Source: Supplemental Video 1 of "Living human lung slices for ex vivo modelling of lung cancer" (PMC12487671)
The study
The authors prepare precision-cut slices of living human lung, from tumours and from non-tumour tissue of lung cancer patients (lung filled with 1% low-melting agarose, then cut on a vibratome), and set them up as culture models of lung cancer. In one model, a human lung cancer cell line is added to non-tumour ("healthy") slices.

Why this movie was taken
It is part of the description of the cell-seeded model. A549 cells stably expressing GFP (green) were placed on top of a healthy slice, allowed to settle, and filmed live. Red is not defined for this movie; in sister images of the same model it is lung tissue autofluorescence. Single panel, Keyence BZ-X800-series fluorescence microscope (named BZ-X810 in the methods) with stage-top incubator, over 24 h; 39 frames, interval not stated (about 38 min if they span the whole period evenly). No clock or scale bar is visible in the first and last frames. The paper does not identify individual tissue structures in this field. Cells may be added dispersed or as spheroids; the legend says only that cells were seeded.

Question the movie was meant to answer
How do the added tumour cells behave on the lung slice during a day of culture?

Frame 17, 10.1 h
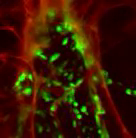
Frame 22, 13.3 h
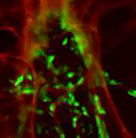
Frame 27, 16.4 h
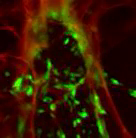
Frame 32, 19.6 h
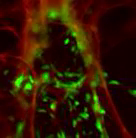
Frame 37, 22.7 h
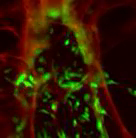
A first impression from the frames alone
A tissue patch appears to change shape as the oval cell anchors on it. Seen: the patch is broad and angular in most frames up to 15.2 h. By 16.4 h, when the foot reaches this place, it reads as a narrower, more horizontal strand continuous with the GFP-positive group across the band, while the thick band stays in place. Inference: this may be traction by one identifiable cell deforming fine lung matrix, a more local case than the slow bending of the oblique strand. GFP overlap could alter the apparent outline, and 15.8 h is missing from the contact sheet, so confidence is moderate.

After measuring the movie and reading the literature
Tissue patch only looks reshaped under glowing cells
A small piece of lung tissue seems to narrow into a strand when a tumour cell reaches it, but its own red signal keeps nearly the same shape and the apparent new strand is green tumour-cell signal overlapping it.

What could not be tested comes first. There is one patch, one event and one movie, in a single compressed widefield view without raw channels or depth. Whether the cells grip the tissue, or touch each other, stays unknown.

The first reader saw a pointed patch of autofluorescent lung tissue turn into a narrower strand as a tumour cell put its foot on it, and suggested traction on fine matrix. The reader's own test was to look in the tissue channel alone.

In merged colour the change is visible. At about 13-14.5 h the patch is a broad orange wedge; from 16.4 h a yellow-green streak runs from the left cell group, across the band, to the oval cell. The missing 15.8 h frame shows the foot already at the tip (green 109, from near 0 at f23) while the wedge is still broad.

In red the wedge stays. Mean thickness is 7.2-7.7 px in eight frames before and 7.2-7.7 in eight after (p = 0.53), while a planted half-pixel squeeze is separated from both sets. The same measurement does find a real earlier shrinkage of this patch (p = 0.0003). Swapping channels shows what draws the strand: old red with new green leaves the 'before' size range in 64 of 64 pairings, and new red with old green stays within it in 63 of 64. The pairings are resampled from 16 frames, so they describe one event.

Some measurements lean the other way. At the lowest of three thresholds there is slight thinning (p = 0.038, less than a planted half pixel). The upper edge fits a half-pixel shift and outline overlap is lower than between neighbouring windows; the outer part of the wedge is thinner in some later windows. These may come from compression or crosstalk beside bright green, which I did not separate. A pull below about half a pixel, roughly 1.5 um, remains possible.

The green arrives from two sides: the oval cell's foot from upper right and a hooked process of the left group over the band. I infer different cells overlying one spur. The clear red shrinkage of the wedge's upper shoulder came mainly between f10 and f17, before the foot, as a green object left that spot; its cause is not settled.

The source passages read mention migration and infiltration but no tissue deformation, and Fig 6D shows this field only at the start. A549 traction on artificial matrix is published, strongest after TGF-beta. This event does not add a demonstrated case. I score it as a colour-overlap artefact.

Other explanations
(a) Traction by the oval cell on the patch: about 6%. For: small upper-edge shift, slight thinning at the low threshold, distal thinning at x=43 by f31-37. Against: no thinning at the two higher thresholds, and less than a planted 0.5 px squeeze at all three; no displacement above 0.5 px. Pulls below about 0.5 px (roughly 1.5 um), or in depth, are not excluded. 
(b) Slow relaxation, focus change or bleaching: about 4% as the cause at f25-29. More likely for the earlier red shrinkage of the upper shoulder (0.64-0.68 of reference at f1-10 to 0.52-0.57 at f15-26). That shrinkage coincides with a green object leaving (shoulder G 65 at f5, 16 at f15), so overlap or crosstalk is also possible; its cause is not settled. 
(c) Compression alone: about 3%. Blocks are visible in red beside bright green, but the green processes last for many frames.

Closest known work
Nearest, PMC4495419 (opened): A549 cells deform matrix by Rho/ROCK contractility after TGF-beta; untreated cells had lower strain energy (0.1 vs 0.18 pJ) and, unlike treated ones, did not clearly pull a thick collagen gel. Same cell line and proposed mechanism; differs in gel versus lung slice, and deformation was measured there but not demonstrated here. Nothing is left as new. 
PMC9098560 (opened): bladder cancer cells push and pull collagen fibres by microns; other cells, gel. 
PMC5206731 (opened): H1299/H157 spheroids realign collagen; other lines and scale. 
PMC6342997 (opened): A549-GFP cells adhere to and migrate along fibroblast protrusions; migration, not deformation. 
PMC13632008 (opened): breast cancer cells invade decellularised mouse lung slices; passages read do not describe strand deformation. 
PMC3316584 (not opened, search only): 3D traction in invasion.

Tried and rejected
Thickness with a floating background: 5-11 px scatter over the movie, too noisy; replaced by fixed normalised thresholds with planted squeezes. Subtracting 0.25 x green: no consistent change, but smaller values at f30-32 (22-35 px against 45-63 at f20-25), an arbitrary correction that removes red under green. Pixelwise dR-dG correlation 0.05: no simple global crosstalk. Outline overlap went against a strictly unchanged outline and could not exclude a 2 px squeeze. The oblique strand failed as a real control because tracking jumped between structures; the early shrinkage of the same patch served instead. Local band registration failed at f35 and f37 (2 px jumps along a featureless band); global drift is within 0.3 px. A check failed with a code error.

